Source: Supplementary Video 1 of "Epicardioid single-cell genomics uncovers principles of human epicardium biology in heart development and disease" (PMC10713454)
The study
The authors grow human pluripotent stem cells as 3D spheroids, push them towards heart cell types with a timed series of signalling factors, with or without retinoic acid (RA), and study the cell types that form, their organisation and their function.

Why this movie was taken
It is part of the basic comparison of spheroids made with and without RA. It shows one spheroid at day 15 of differentiation, made with 0.5 µM RA added from day 2 to day 5; a companion movie shows one made without RA. In the protocol, spheroids are embedded in a collagen I gel on day 8 and then kept in maintenance medium. The image is a single brightfield view with no fluorescent marker; the dark mass is the spheroid. The cell line, frame interval and recording length are not given, and no clock is printed. Scale bar 500 µm.

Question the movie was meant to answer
Does a day 15 spheroid made with RA show any movement of its own, and if so, where and with what timing?

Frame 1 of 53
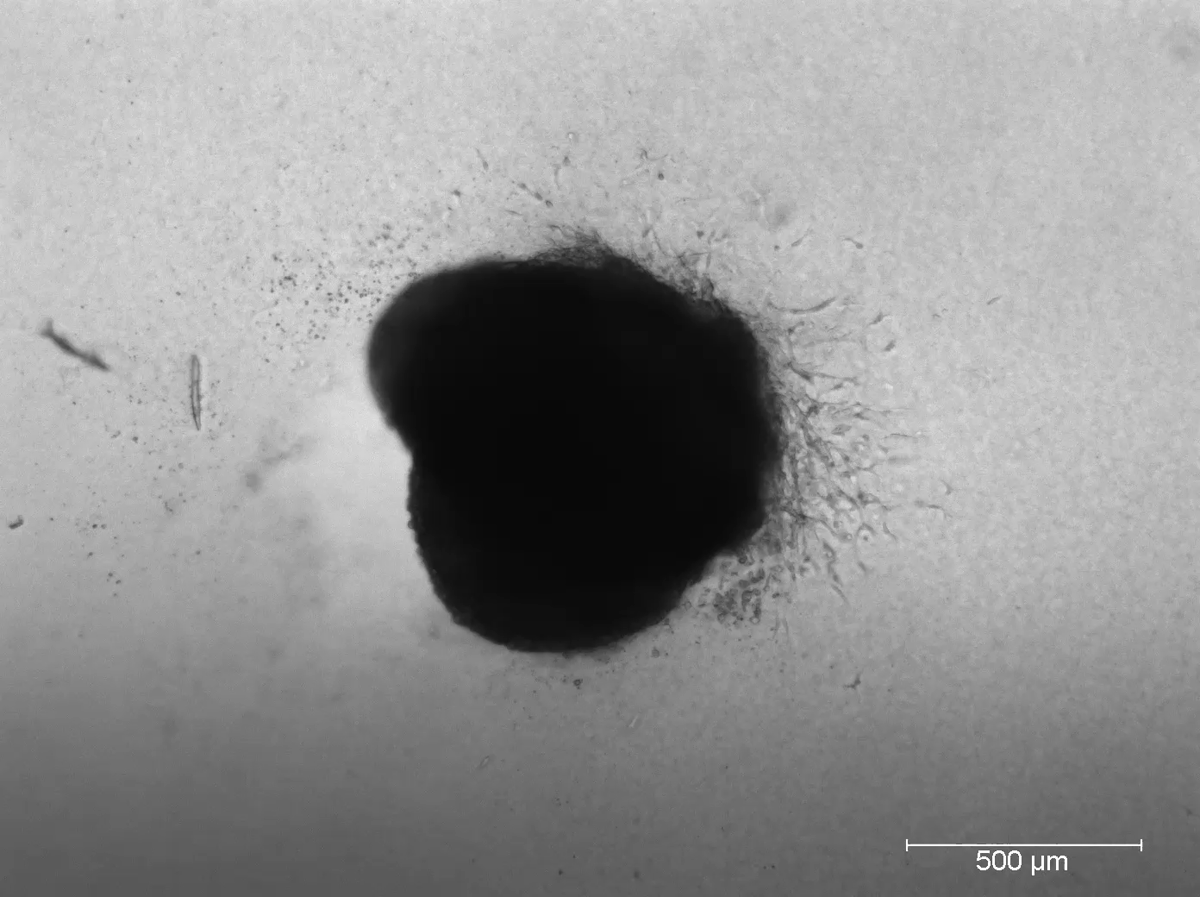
This is a spheroid of heart-lineage cells grown from human pluripotent stem cells and anchored in collagen I. RA given on days 2–5 mimics an embryonic patterning signal whose effect depends on dose and timing: in other human stem-cell work it has favoured ventricular, atrial or epicardial fates (PMC11191368). In the published work, such spheroids form a myocardial interior wrapped in an epicardial layer, in an RA-dependent arrangement likened to the left ventricular wall (PMC12564065). Cardiomyocytes at this stage can fire spontaneously: each action potential admits calcium, calcium engages the sarcomeres, and gap junctions spread excitation so that the tissue shortens together. The movie asks whether this spheroid beats, where, and with what rhythm.

The tissue is a compact mass about 0.87 mm across, too thick for light to pass, so any contraction inside must be read from its outline. A smooth, rounded lobe, slightly translucent at its rim, is set off from the main body by a notch; this free margin could reveal shortening well. On the opposite side, elongated, branched cells have left the spheroid and invaded the collagen for roughly 0.3–0.4 mm. They are probably mesenchymal, perhaps epicardium-derived cells that underwent EMT, but no marker identifies them, and they may tether that side. A single frame cannot say whether the muscle is relaxed or contracted, so this outline is only a provisional reference.

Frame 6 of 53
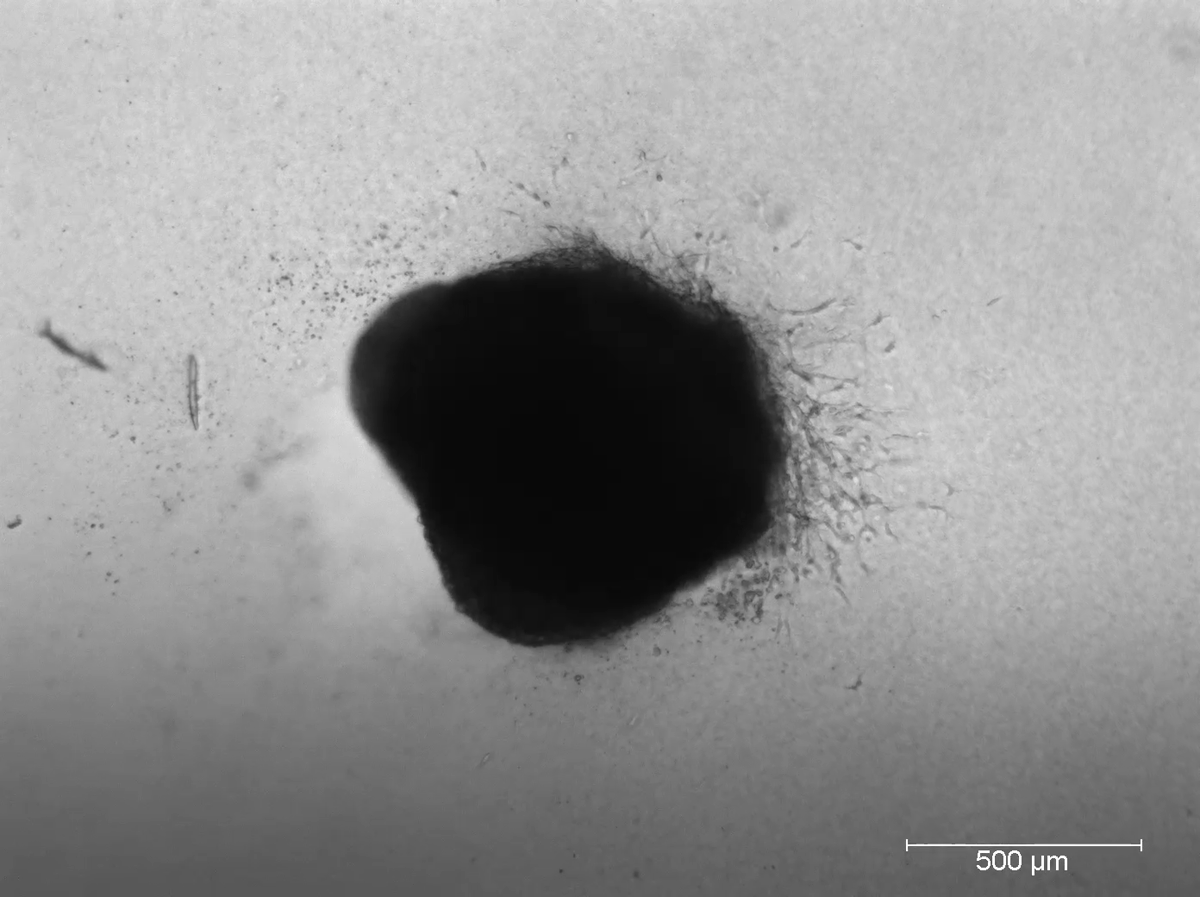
The heart muscle in this spheroid contracts: after staying still through frame 5, the tissue changes shape within a single frame step. The flank below the notch pulls inward by roughly 25 µm, and the lower margin between the flank and the outgrowth lifts by nearly 20 µm. The notch straightens as the translucent lobe swings outward by about 35 µm and also toward the flank, leaving a dent at its shoulder. The margin beside the outgrowth bulges outward by 10–15 µm and pushes the invading cells about 5 µm ahead of it, while gel beyond the lobe is pushed a similar distance the other way, so the tissue is deforming rather than the whole field sliding.

An abrupt onset after a pause fits an action potential spreading through coupled cardiomyocytes, though one event cannot establish a rhythm. The silhouette's area changes by less than 1%: the body shortens by about 3% along one axis and lengthens by about 3% along the other, as nearly incompressible muscle would. The lobe keeps its width, so it seems to be carried or bent at its base rather than inflated. The stillness beforehand suggests that the first frame's outline was the relaxed state. The outgrowth side yields outward, so the invading cells are not seen acting as a tether.

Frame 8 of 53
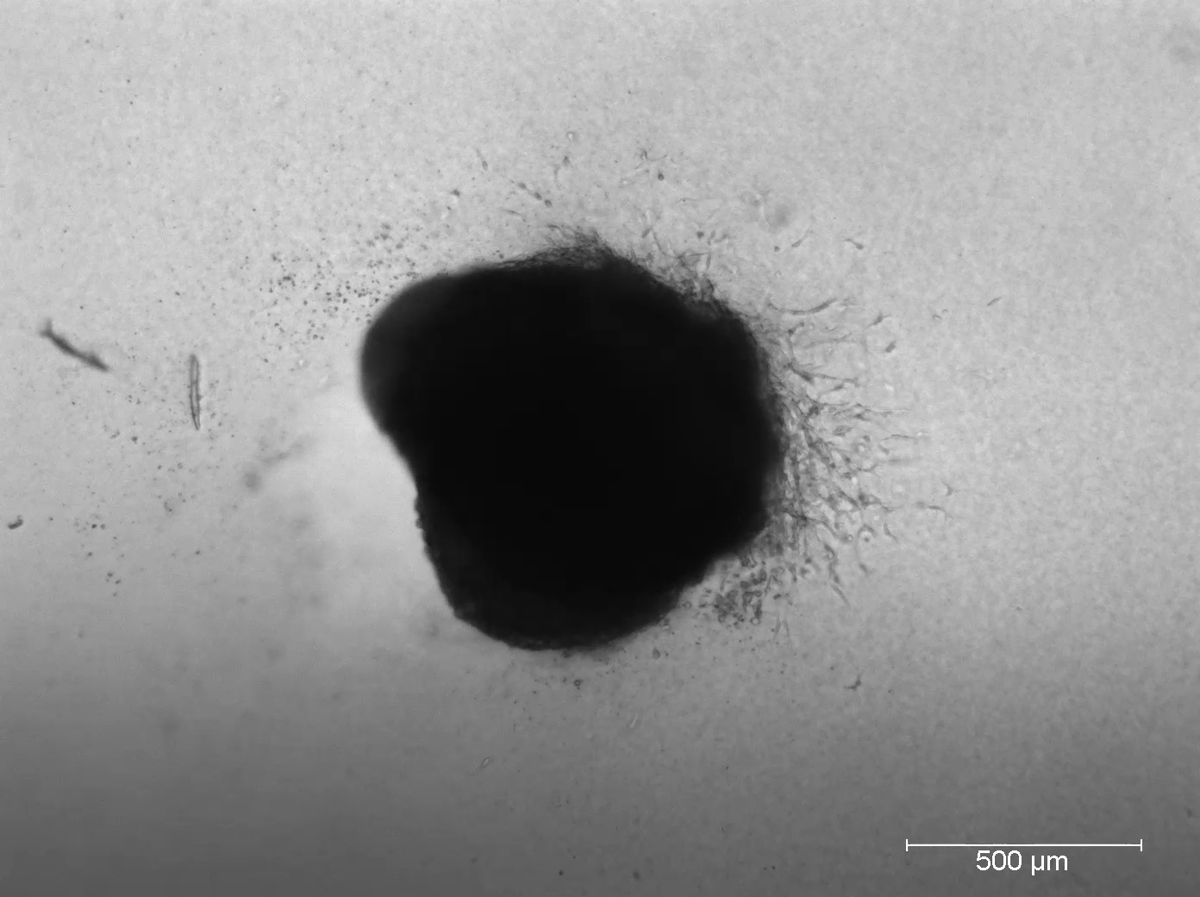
The contracted muscle is now relaxing, and not all regions let go at once. The lobe and flank hold their deformed position through frame 7, while the lower margin has already begun to settle. By frame 8 the lower margin has returned most of its lift, the lobe margin withdraws by roughly 20 µm, and the flank moves outward by only about 10 µm, keeping more than half of its inward shift. The notch deepens and the shoulder dent fades. Relaxation is therefore well under way but unfinished.

The brief hold suggests force was sustained near its peak. Relaxation probably follows as cytosolic calcium is returned to the sarcoplasmic reticulum by SERCA and expelled by the sodium–calcium exchanger; cross-bridges then detach, and stretched tissue recoils elastically. Calcium itself is not seen here.

The early release of the lower margin could mean that muscle there was activated first or contracts more briefly; uneven stiffness could also produce it. The invading cells slip back by a few micrometres as the bulge beside them subsides. Without a frame interval, the duration of the beat remains unknown.

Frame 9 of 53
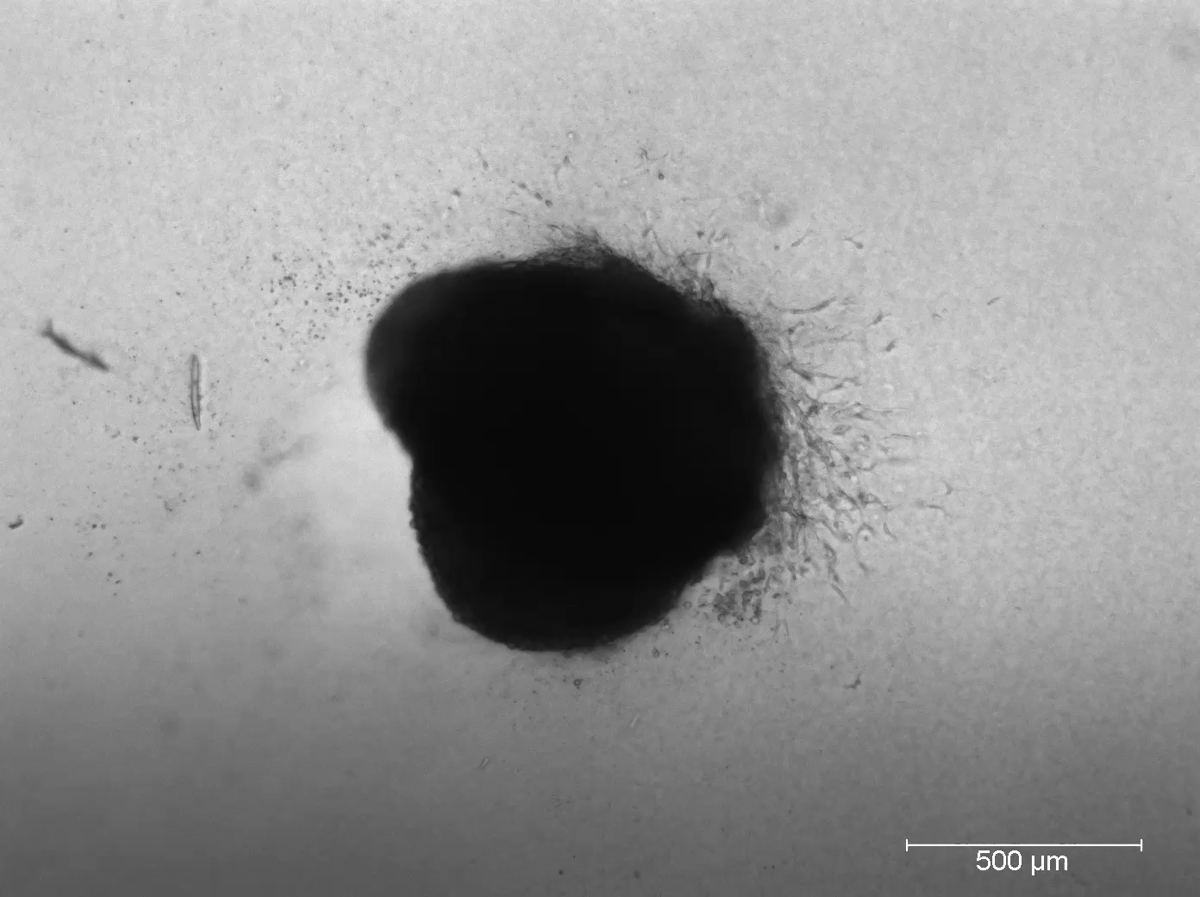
The heart muscle is completing most of its relaxation. The lobe margin draws back by roughly another 10 µm, about half the previous step, while the flank below it moves outward by a similar distance, its larger share of recovery coming now, and the notch sharpens into a distinct fold. The lower margin, which returned earlier, barely changes. About nine-tenths of the excursion is now recovered at the lobe, although relaxation may not be complete.

The tissue shortened within one frame step but is taking at least two to recover. This asymmetry is common in heart muscle, where calcium release is abrupt but calcium removal and cross-bridge detachment take longer. The lobe's slowing probably reflects fewer attached cross-bridges and weakening elastic recoil, with viscous drag from the tissue and gel; brightfield cannot separate these.

The regions do not recover in step: the lower margin leads and the flank finishes catching up here. The margin beside the invading cells also draws back by about 10 µm from its bulge, so that side takes part in the beat rather than standing still.

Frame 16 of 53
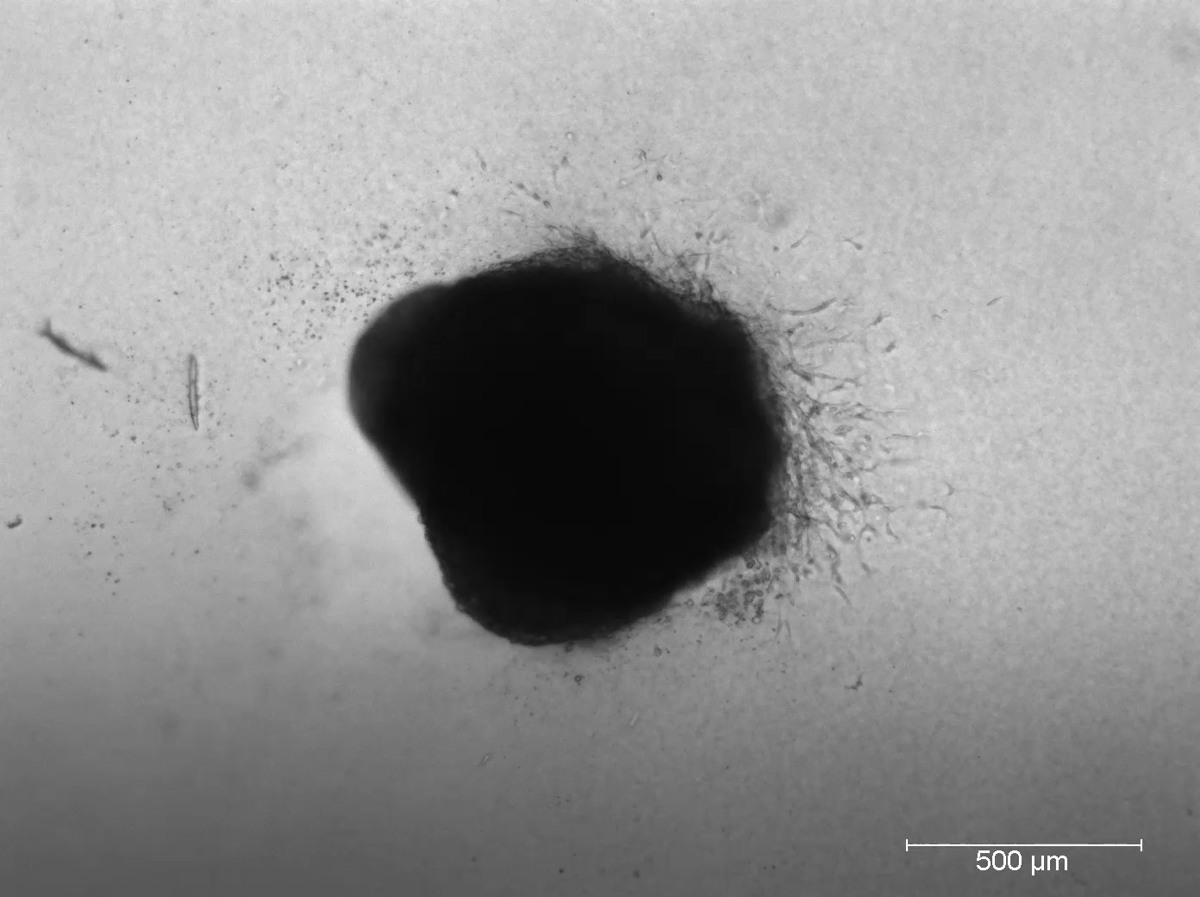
The heart muscle fires again, so the first contraction was not an isolated twitch. After holding close to its resting outline from about frame 10 through 15, the spheroid contracts within one frame step at frame 16. It repeats the earlier pattern: the lobe swings outward by roughly 35 µm, the flank below it draws inward by nearly 30 µm, the notch straightens, the shoulder dent returns and the lower margin lifts by about 17 µm. The outgrowth side again bulges outward, nudging the invading cells by about 5 µm.

The quiet outline shows that relaxation was essentially complete by frame 9–10. Onsets at frames 6 and 16 give one ten-frame interval, over half of it at rest; one interval cannot establish regularity.

With no stimulation described, the trigger is probably intrinsic: immature human cardiomyocytes often depolarize slowly between beats through pacemaker currents and calcium cycling until they reach threshold. The matching deformation suggests that excitation recruits much the same coupled muscle each time, although its starting site cannot be resolved.

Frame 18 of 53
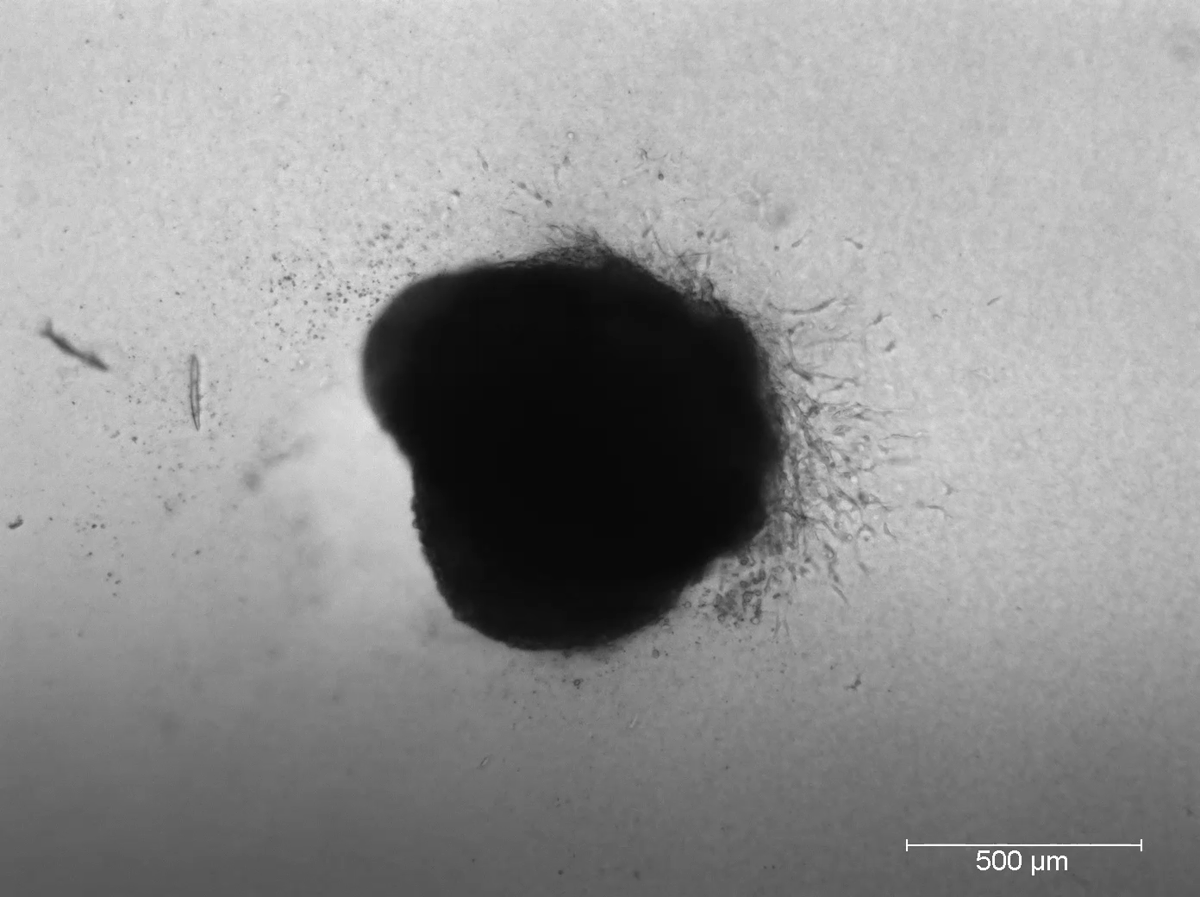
The heart muscle is relaxing from its second beat, again after a brief hold. The lobe and flank are essentially unchanged from frame 16 to 17, while the lower margin has already eased slightly, as it did after the first beat. By frame 18 the lobe has drawn back by roughly 30 µm, the flank below it has moved outward by roughly 20 µm, the notch has reopened and the shoulder dent has smoothed out. The lower margin settles by about 10 µm, and the bulge beside the invading cells subsides by a similar amount.

Most of the excursion is recovered in this one step, more than at the matching point of the first beat. Relaxation may have been faster, but the camera may simply have caught this beat at a slightly later phase, and brightfield at this sampling cannot tell the two apart.

The repeated sequence of abrupt shortening, hold and reversal suggests a reproducible calcium-driven contraction cycle across the same coupled muscle. The early easing of the lower margin has now appeared in both beats, so it is probably a real regional difference in timing, whether electrical or mechanical.

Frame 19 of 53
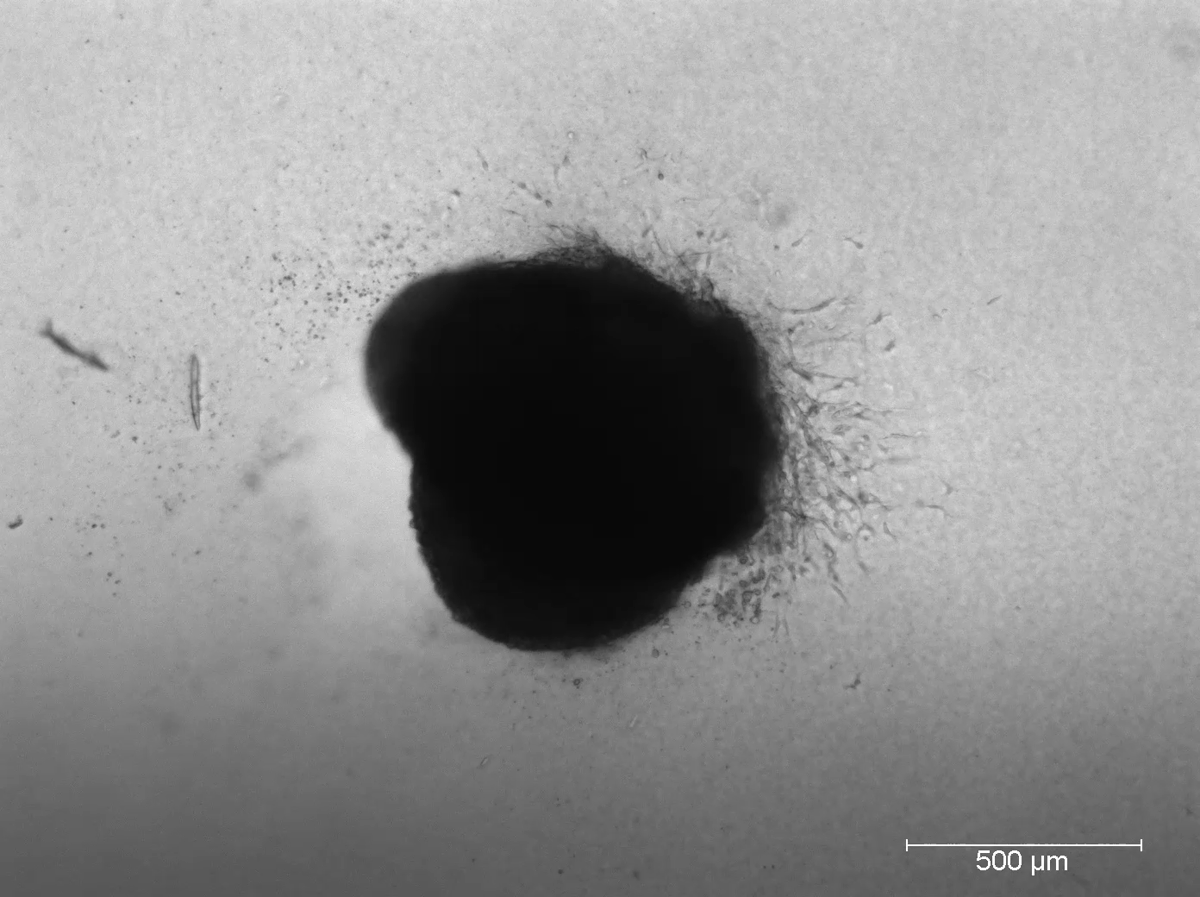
The heart muscle is finishing its relaxation from the second beat. The lobe margin withdraws only another 6 µm or so and the flank below it eases outward by about 5 µm, sharpening the notch, after a step of roughly 20–30 µm just before. The spheroid is now close to its resting outline, about three frames after onset, as in the first beat.

This fast-then-slow return has now occurred in both beats. The late phase is probably the last cross-bridges detaching as calcium falls, together with viscous settling of tissue and gel as elastic recoil weakens. The final step is smaller than after the first beat, as expected if more recovery had already happened by the preceding frame; it still does not separate faster relaxation from later sampling.

The margin beside the invading cells also completes its last few micrometres of return, so this slow tail is shared around the spheroid rather than confined to the free side.

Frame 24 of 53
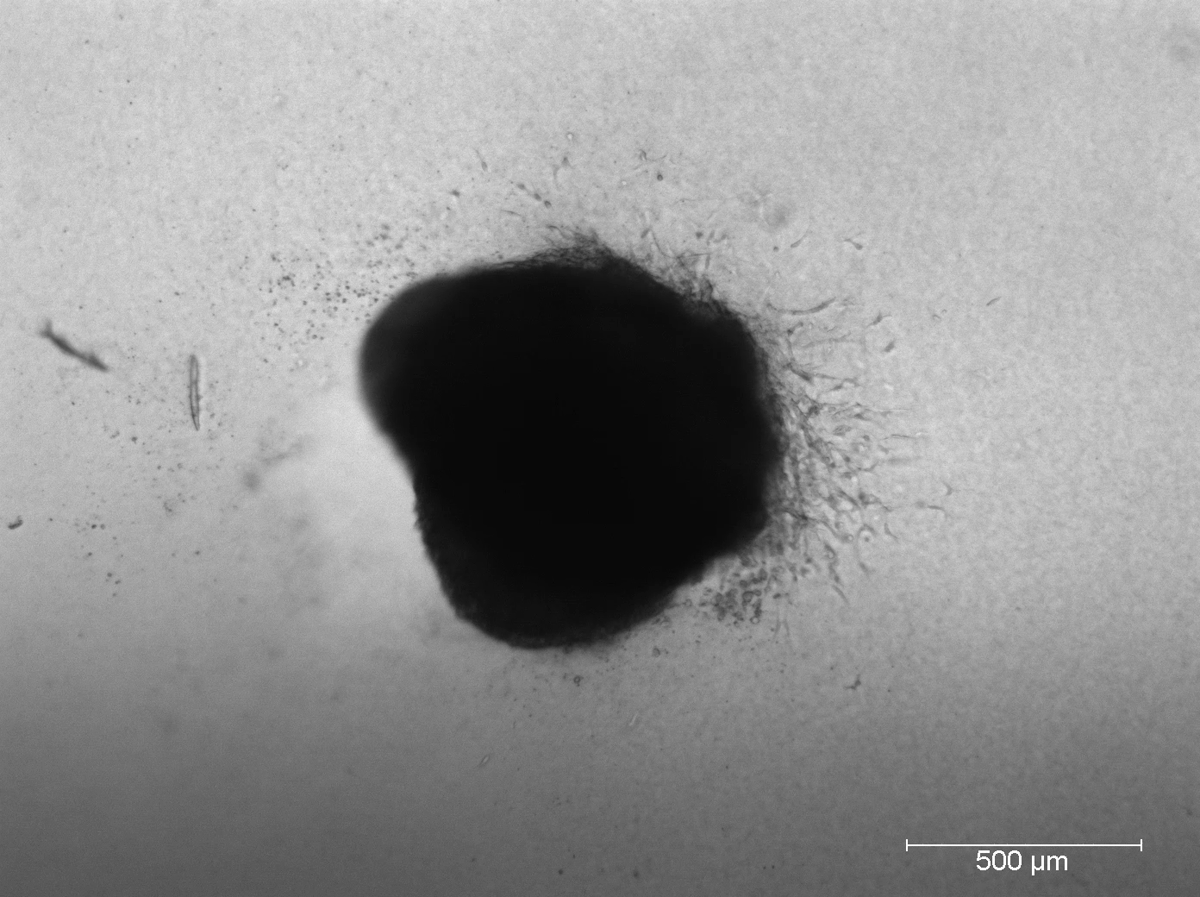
The heart muscle begins a third contraction, apparently caught partway through shortening. The spheroid holds its resting outline through frame 23; at frame 24 the lobe has swung outward by only about 13 µm, roughly two-fifths of its usual travel, whereas the flank has covered about three-fifths of its inward shift and the lower margin still more. The bulge on the outgrowth side has barely begun. A beat that was simply weaker should scale every region down together, so this uneven pattern favours a full beat caught mid-rise, softened by movement during the exposure; the next frame should decide.

The lower margin, first to release in the earlier beats, also seems to lead here. Excitation or force may arise earlier in that region, or the lobe and outgrowth side may follow only after slack is taken up.

Onsets now fall at frames 6, 16 and 24, so the interval shortens from about ten frames to about eight, mostly through less time at rest. If frames are evenly spaced, the beating is repeated but not strictly regular. Faster diastolic depolarization or earlier spontaneous calcium release in the pacemaking cells could bring threshold forward, though neither is visible here.

